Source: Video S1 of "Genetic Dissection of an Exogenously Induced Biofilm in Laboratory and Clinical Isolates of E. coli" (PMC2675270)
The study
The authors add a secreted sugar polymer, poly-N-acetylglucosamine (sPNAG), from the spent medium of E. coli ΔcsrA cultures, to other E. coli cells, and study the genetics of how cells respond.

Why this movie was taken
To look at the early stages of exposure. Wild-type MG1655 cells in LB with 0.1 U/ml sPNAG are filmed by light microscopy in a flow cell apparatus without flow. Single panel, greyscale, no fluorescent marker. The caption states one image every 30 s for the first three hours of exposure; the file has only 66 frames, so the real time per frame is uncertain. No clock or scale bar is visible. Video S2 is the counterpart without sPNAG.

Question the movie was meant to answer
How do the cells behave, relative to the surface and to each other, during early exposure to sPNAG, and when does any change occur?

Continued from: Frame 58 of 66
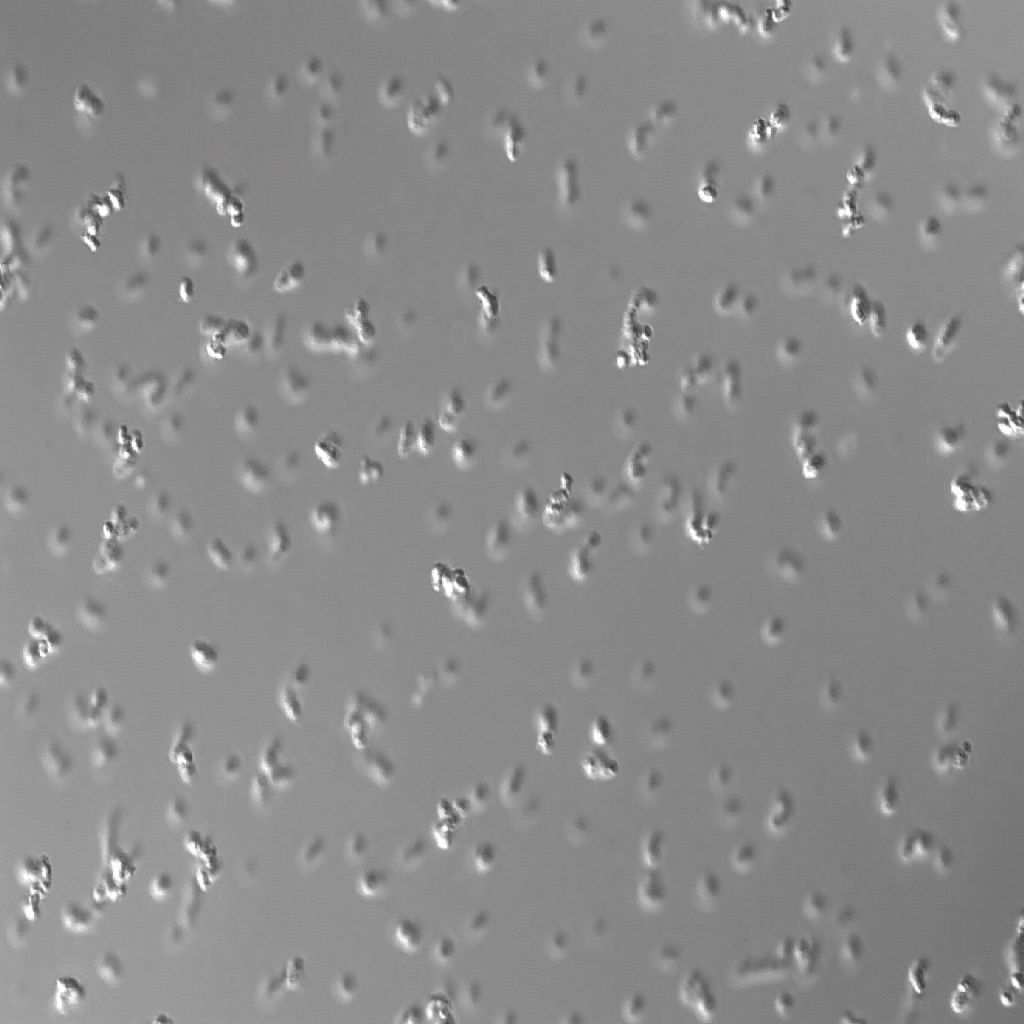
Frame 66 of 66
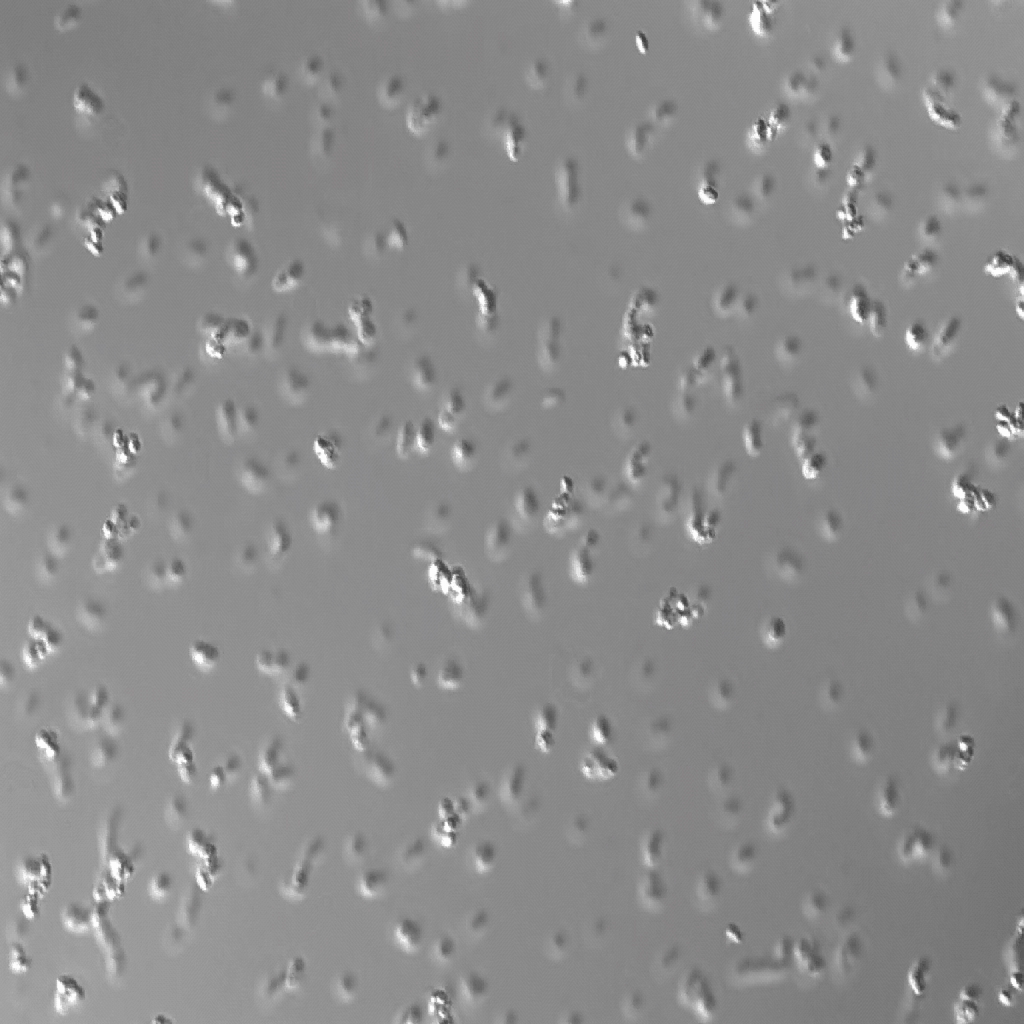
Cells are still being captured, and to the end of the movie the suspension keeps delivering preassembled clumps. In the latest frame a dense group of ten or so cells comes into focus over open surface; a blurred mass of similar size lay nearby one frame earlier, probably the same clump descending. Focus now lies above the flat-lying residents, so this clump has probably not touched down and its hold is untested. A branched group settles near other residents and stays for most of the interval, and at frame 65 a multicellular cluster gains a long side chain that is still there in the final frame. Contact still does not guarantee capture: a small group touches a resident pair and is gone one frame later. The aggregate whose arm folded in shows a blurred extension again, so some folds may stay loose or it has caught new cells.

Over the whole movie, landing came first, joined arrivals and seeding followed, then clump merging and compaction. Every first-frame cell I can follow keeps its place, and isolated ones never clearly lengthen or divide; late arrivals from suspension are no longer than early ones. Aggregation here needs no visible growth, which favours passive bridging, probably by sPNAG, and fits killed cells better than growing ones, but the interval is too uncertain to settle it.

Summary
*E. coli* cells build a surface population by landing from suspension and sticking to one another, not by visible growth. About fifteen mostly single cells were present at frame 1, roughly fifty in-focus cells by frame 10, and about a hundred cells or groups by frame 19, when many newcomers arrived already joined. From frames 19 to 35, settled cells seeded clusters by capturing passing cells, and landings on bare surface thinned. Clumps travelled and merged around frame 40, and some open chains folded into compact clusters, first near frame 16 and again from frames 45 to 57. Preassembled clumps were still arriving at frame 66, while many singles stayed alone and some loosely held groups moved off.

Positively charged sPNAG probably bridges negatively charged envelopes, with jostling bringing more contacts together; native adhesins could contribute. Frame 19 is about 9 minutes at 30 s per frame or 36 minutes at 2 min; frame 66 is about 33 minutes or 2 h 10 min. Frame sampling could make both wrong.

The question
Partly answered. Cells settle first, mostly singly (frames 1 to 10), and every early resident that can be followed keeps its place. Joined arrivals become common by frame 19, and surface clusters clearly grow by frames 26 to 35, then merge and compact through frame 66. The change is gradual, with no single onset, and clumping probably begins in suspension, out of view.

The study's other available movie is a useful but imperfect comparison: the files named Video S2 and Video S3 hold the same film, and because its cells lengthen and divide it is probably the polymer-free one. There too cells land, so settling alone does not need sPNAG. At similar crowding, however, groups of four or more hold about 5% of its cells, against nearly 20% here (frames 19 to 26), and joined arrivals are far less prominent. That supports an sPNAG effect on clumping. It does not establish a living response: here residents and late newcomers show no growth, which favours killed cells and a passive mechanism. Focus rises above the settled cells, the interval is uncertain and a long lag could look the same, so this is likely, not proven.

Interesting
1. Open chains become compact clusters (notably frames 45 to 57), sometimes within one frame step. Jostling may trap folds with new bridges, or motile members may pull. The change is fairly certain, the cause is not. Faster three-dimensional imaging of live, killed and flagella-less cells would separate these.

2. A few settled cells abruptly lose most of their contrast while a faint outline stays put (frames 33 to 50). They probably leak their cytoplasm and leave ghosts still fixed to the surface, as lysing *E. coli* can (PMC3869158). The fading is clear and far faster than the loss of focus; lysis is inferred. A dye that enters only leaky cells would test it, and would show whether ghosts still capture partners.

3. Clumps hold together while they travel, and one that lingered beside residents for about six frames moved off whole (frames 50 to 57). Cell-cell bonds may outlast surface bonds, so the two could use different adhesins. Moderately sure, since that clump may never have attached. Measuring detachment and breakup under stepped flow, with fimbrial mutants and varied sPNAG doses, would test it.

